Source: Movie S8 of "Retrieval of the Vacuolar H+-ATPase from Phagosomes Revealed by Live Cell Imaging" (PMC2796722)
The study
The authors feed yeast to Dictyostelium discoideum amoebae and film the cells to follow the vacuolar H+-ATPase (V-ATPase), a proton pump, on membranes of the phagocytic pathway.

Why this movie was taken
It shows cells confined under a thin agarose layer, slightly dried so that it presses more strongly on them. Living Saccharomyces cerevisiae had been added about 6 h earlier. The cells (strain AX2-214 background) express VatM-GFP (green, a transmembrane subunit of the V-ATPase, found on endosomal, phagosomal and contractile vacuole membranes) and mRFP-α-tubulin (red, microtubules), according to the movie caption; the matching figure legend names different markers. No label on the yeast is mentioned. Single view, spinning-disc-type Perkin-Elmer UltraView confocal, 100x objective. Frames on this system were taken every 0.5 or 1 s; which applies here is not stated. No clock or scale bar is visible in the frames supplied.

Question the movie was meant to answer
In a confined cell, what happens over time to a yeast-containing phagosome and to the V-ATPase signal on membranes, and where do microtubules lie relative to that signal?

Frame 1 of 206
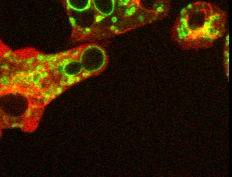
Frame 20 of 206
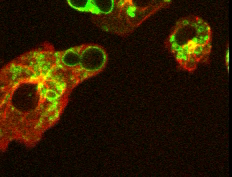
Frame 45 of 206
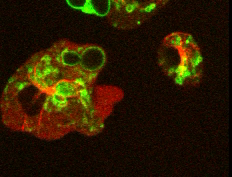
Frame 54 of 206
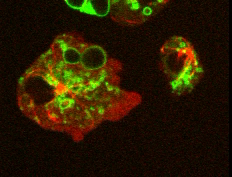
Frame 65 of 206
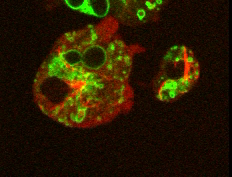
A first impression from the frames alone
The yeast stays almost fixed while the amoeba flows around it, and release uncovers it rather than pushing it out. The larger lobe keeps nearly the same position in the field while the cell body gathers beside it, encloses it, repolarises and leaves. The lobe goes from cell tip to interior to rear without moving, and the yeast stay in place after opening. The prey is probably pinned between agarose and substrate like a post. The retracting rear would then press and thin the membrane against it, a mechanical route to release that need not depend on phagosome maturation.

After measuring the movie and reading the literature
Pinned yeast stays put while its amoeba leaves
In this one cell, pressed under agarose, the larger part of a swallowed yeast stays nearly fixed while the amoeba moves around it and finally off it, as the source paper largely says for this very movie; the smaller part, however, is swung about with the cell and swings back once freed.

The cause proposed by the first reader, a rear that presses and thins the membrane, cannot be tested here: Movie S8 has no actin, myosin or tension marker. What can be tested is the motion, in one event.

The amoeba has swallowed a two-part yeast, probably a budded pair, and is pressed under agarose. The larger part hardly moves: its centre stays within 3.2 pixels while the cell's nucleus travels about 100. It begins in a narrow tip, is surrounded by cytoplasm by about frame 65, and lies at the rear edge from about frame 110. The membrane opens fully at about frames 176-178 and the cell withdraws. Averaging the last frames reveals a faint disc, the yeast itself, within about two pixels of its first place. For this body, release is uncovering.

Counting S8, 3 of 4 premature-release movies show fixed prey and a moving host: S8, S9 and S11. In S10 the phagosome shifts before release, which speaks against a general rule. The yeast stays put after release in 2 of 3 movies where it can be seen (S8 larger body, S11; not S10). In both normal-release movies prey moves within the cell, and in S7 it is displaced by more than ten pixels as it leaves.

The statement that 'the yeast stay in place' fails for the smaller body. At a nearly constant distance from the larger one it turned from 0 to 68 degrees as the cell moved, and had already come back to 54 just before it opened. Once outside it swung on to 15 degrees by frame 165 and stayed there (with blank and injected controls). The S11 bud did not swing, so this is 1 of 2. Recoil of a loaded prey and a push by the cell edge cannot be told apart.

Against membrane thinning, the lobe sat in a tip for some 45 frames without release, and its outer ring dimmed and partly recovered well before it opened. The authors instead propose that a trapped phagosome cannot be moved off the cortex by its usual actin pulse.

The main finding is in the source paper. It says of this movie that agarose holds the phagosome in place, that the motile cell is impeded, and that exocytosis follows; all 14 such phagosomes were immobilized, 10 in cells trying to leave. Fig 5A shows frames from it. The swing was not found by keyword in the paper or in eight searches.

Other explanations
1. Failure of the cortical actin 'kick' that normally keeps phagosomes off the cortex, followed by fusion (the authors' view): about 55%. For: paper's text on actin and MyoB. Against: not testable in S8, no actin marker.
2. Mechanical thinning or tearing by the retracting rear: about 20%. For: opening at the edge while the cell retreats. Against: earlier tip position without release; VatM-GFP membrane becomes smooth plasma membrane, as in fusion.
3. Active expulsion: under 10% for the larger S8 lobe (stays within about 2 px); open for the smaller lobe, which swung outward after opening, and not excluded in S10.
4. Yeast stuck to the glass rather than squeezed: about 10%, not excluded; one pivot fits either.
5. Stage drift, tracking error, repeated frames: very unlikely as the cause of a fixed lobe in a moving cell; the same tracker finds large motion in S7.
6. Smaller lobe is a vacuole and not yeast: unlikely, since a solid faint disc of matching size is left outside the cell. A third, smaller vacuole does separate and stays in the cell.

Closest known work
Nearest: PMC2796722 (source, passages opened): same movie, same claim of an immobilized phagosome, moving cell and resulting exocytosis; it differs in giving no track found by me and in proposing failed actin pulsing, not membrane thinning. Left as new: only numbers, the larger yeast's fixed place after release, and the one-event bud swing. PMC3022777 (passages opened): Dictyostelium with budded yeast under agarose, force at the bud neck, release of partly engulfed yeast; uptake, not exocytosis of pinned prey. PMC5900056 (passages opened): Cryptococcus leaves Dictyostelium by WASH-dependent exocytosis and vomocytosis; cites the source, no confinement-triggered release found. PMC7007555 (not opened, abstract opening): pressing Dictyostelium recruits myosin II and shifts cells to blebs; no prey mentioned. PMC4598863 (not opened): contractile actin sheath at the confined rear. PMC1524958 (not opened): magnetic particles twisted inside macrophages by an outside field, not by the cell.

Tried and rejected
Cell-mask centroid in S8 (merges or is cut; used nucleus). Distance to edge from the filled mask (uninformative after f110). Free search for the small released yeast (captured by the larger lobe before f180), replaced by an arc search with blank and injected controls. Window centroid at f150-160 (biased by cell exclusion). S10 whole-series excursion of 31.9 px (ring identity changes when the yeast lights up; only separate stretches used). S7 smaller-lobe whole-series track (jumped to the larger lobe). The S8 mechanism, pinning against glass adhesion, and recoil against push could not be tested.

